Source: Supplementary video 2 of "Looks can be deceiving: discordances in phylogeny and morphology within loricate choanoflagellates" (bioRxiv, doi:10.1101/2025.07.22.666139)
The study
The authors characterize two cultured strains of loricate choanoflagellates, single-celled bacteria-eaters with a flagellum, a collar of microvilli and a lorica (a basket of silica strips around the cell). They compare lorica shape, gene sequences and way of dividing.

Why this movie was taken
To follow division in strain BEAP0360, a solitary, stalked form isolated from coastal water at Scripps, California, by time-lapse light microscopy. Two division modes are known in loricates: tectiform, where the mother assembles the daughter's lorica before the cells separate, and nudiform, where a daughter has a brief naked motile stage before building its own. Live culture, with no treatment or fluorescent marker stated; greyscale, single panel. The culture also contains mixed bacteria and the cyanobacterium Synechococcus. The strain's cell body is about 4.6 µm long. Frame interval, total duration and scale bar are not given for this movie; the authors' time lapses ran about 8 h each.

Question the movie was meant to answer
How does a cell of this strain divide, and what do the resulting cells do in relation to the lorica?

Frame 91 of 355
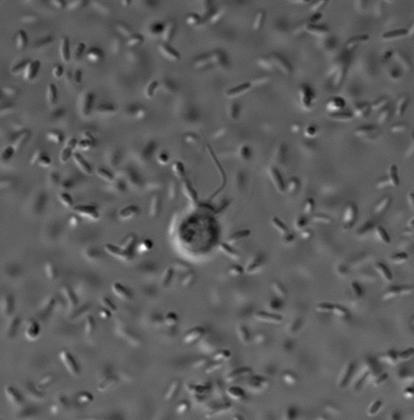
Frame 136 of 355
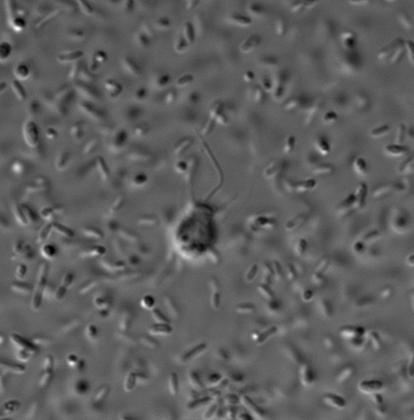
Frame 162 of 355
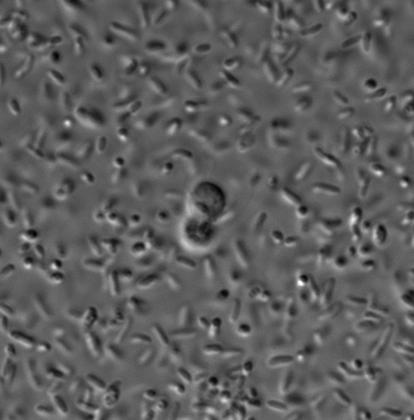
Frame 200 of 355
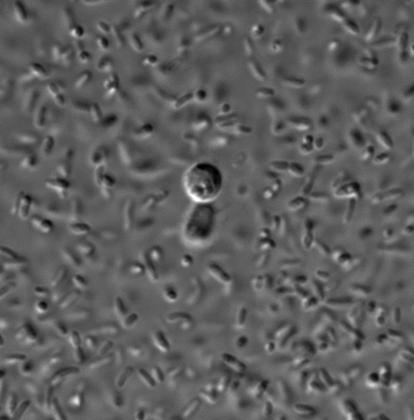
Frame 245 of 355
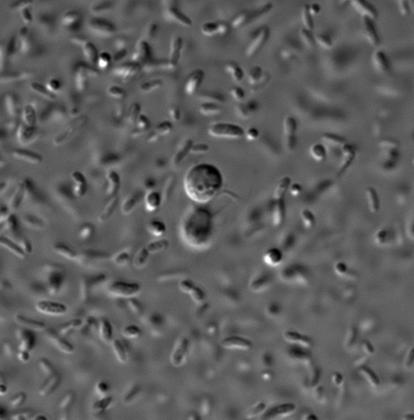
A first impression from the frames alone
The mother squeezes out of her rear position through a narrow waist and becomes one sphere in front before she cleaves. Seen: at 162 the cell is an hourglass with its waist at the former neck. The rear lobe then drains, and by 172 a single round cell lies in front of an empty site. Volume moves from one lobe to the other, so the hourglass is not a cleavage furrow. Inference: a ring or narrowing of the lorica forms the waist, and the wider front chamber gives room for mitotic rounding. The background says division mode matters but does not mention a whole-cell relocation inside the basket. Cortical contraction, swelling, or release of posterior attachments could each drive it.

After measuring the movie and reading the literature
Cell moves forward through waist, then divides
In the one division filmed, this choanoflagellate poured itself through a narrow waist into the front of its glass basket and rounded up there; it then split, and one of the two daughters went back to the rear.

This rests on one division of one cell (1 of 1), and the cause of the waist could not be tested: no silica, membrane, DNA or myosin label exists for this movie, and the only other movie is a different strain that begins already rounded.

Loricate choanoflagellates sit in the rear of a silica basket with collar and flagellum in the wider front. The first reader saw the mother of strain BEAP0360 pass through a waist and become one sphere in front before cleaving. The pixels confirm this.

The flagellum is last seen at frame 158. At 159 a smooth lobe stands in the collar's place, and through 164 the cell is an hourglass. The front edge advances first; the rear edge follows from about 160-161. Signal at the rear site falls to empty-background level while the front site fills. Dark area above and below the neck goes from 196/1131 pixels at 157 to 1026/194 at 166. One sphere remains through 172. A different, oblique furrow opens at 173, higher than the old waist, and completes by 176-177; the lower daughter then lengthens back into the rear site. So the hourglass is not the cleavage furrow, and defocus does not explain it.

What makes the waist is uncertain. The notch is at rows 214-217 in interphase and 215-222 in the measurable passage frames, while the front edge moves about 16 pixels past it. That favours an outside constraint such as the chamber junction. Against this, the notch shifts by up to about 5 pixels, no waist could be measured on the returning daughter, waist widths failed, and electron micrographs show no ring obviously narrower than the rear chamber. The cell's own cortex could hold a neck there. The sphere, about 4.3-4.8 um, is close to the reported 4.6 um rear width, so a need for room to round up is not shown. Contraction, swelling and detachment cannot be separated.

The paper already reports the core event. Supplementary Figure 2 uses this movie: the legend says the cell moves between chambers, divides diagonally and one cell re-enters. It names the chambers opposite to the main text, and its times fit no uniform rate for matched frames 1, 169, 178 and 201. It does not show the hourglass.

The nearest other biology is escape of confined choanoflagellates by flagellum loss and myosin-driven blebbing; that paper also cites older reports of cell deformation before division. Diaphanoeca divides inside its lorica and sends out a naked daughter.

Conclusion: a real event whose main point is in the supplement. Only the hourglass passage is extra, from a single division.

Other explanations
1. Hourglass is a failed first cleavage or two daughters already formed. Seen against: the rear lobe shrinks continuously and vanishes, one sphere follows, and the later furrow is at another row and orientation. No DNA or membrane label. About 2%.
2. Rear half only goes out of focus. Seen against: front and rear signals change reciprocally, the rear edge advances, the sphere is sharp. About 1%.
3. The cell makes its own waist (cortical ring, bleb neck or peristaltic contraction), not the basket. For: by eye a smooth front lobe leads and granules follow. Against: the neck is already near that row in interphase. About 35%; can act together with a lorica constriction. Untested.
4. Light stress or coverslip pressure triggers the move. Against: the cell divides and the cell left in the rear regrows a flagellum. About 7% as a contributor.

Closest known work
Nearest: source preprint 10.1101/2025.07.22.666139 (opened): same cell, same relocation in the supplementary legend. Left as new: only the hourglass passage and its near-stationary waist, in one division.
PMC7895527 (opened, passages): choanoflagellates squeezed to 2 um retract flagella, bleb and escape by myosin II; Acanthoeca spectabilis (nudiform) blebs, Diaphanoeca grandis did not. It states, citing Leadbeater 2015, that 'rare and transient episodes of cell deformation have been reported to precede cell division in certain types of choanoflagellates'. Same: flagellum loss, deformation, deformation before division. Differs: imposed confinement, no lorica chamber change; the Leadbeater cases were not available to me.
PMC6787020 (opened, passages): D. grandis divides inside the parental lorica, two protoplasts stay about 0.3 h, the daughter leaves by the chimney and is briefly naked. Differs: no movement between chambers before division in the passages read.
PMC11853588 (not opened, abstract only): a tintinnid ciliate whose front division product leaves the lorica; different group.

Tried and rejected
- Whole-cell mask by |deviation|: merged with halo and bacteria; trends only.
- Dark-body mask row widths as waist width: left side lost in bright shading; used only for reciprocal area change.
- Two-edge gradient widths: negative or noise values at the waist; no waist width claimed.
- Local contrast to prove a granule-poor leading lobe: inconclusive (front 9-11, rear 11-14 at 159-163); visual only.
- Return waist: the notch found is the gap between daughters; an earlier statement that the returning daughter narrows at the same row is withdrawn.
- Finding costae at the waist in medians: oblique lines beside the neck, collar or costae, cannot be assigned.
- Frame interval from figure stamps: inconsistent, so no speed is given.

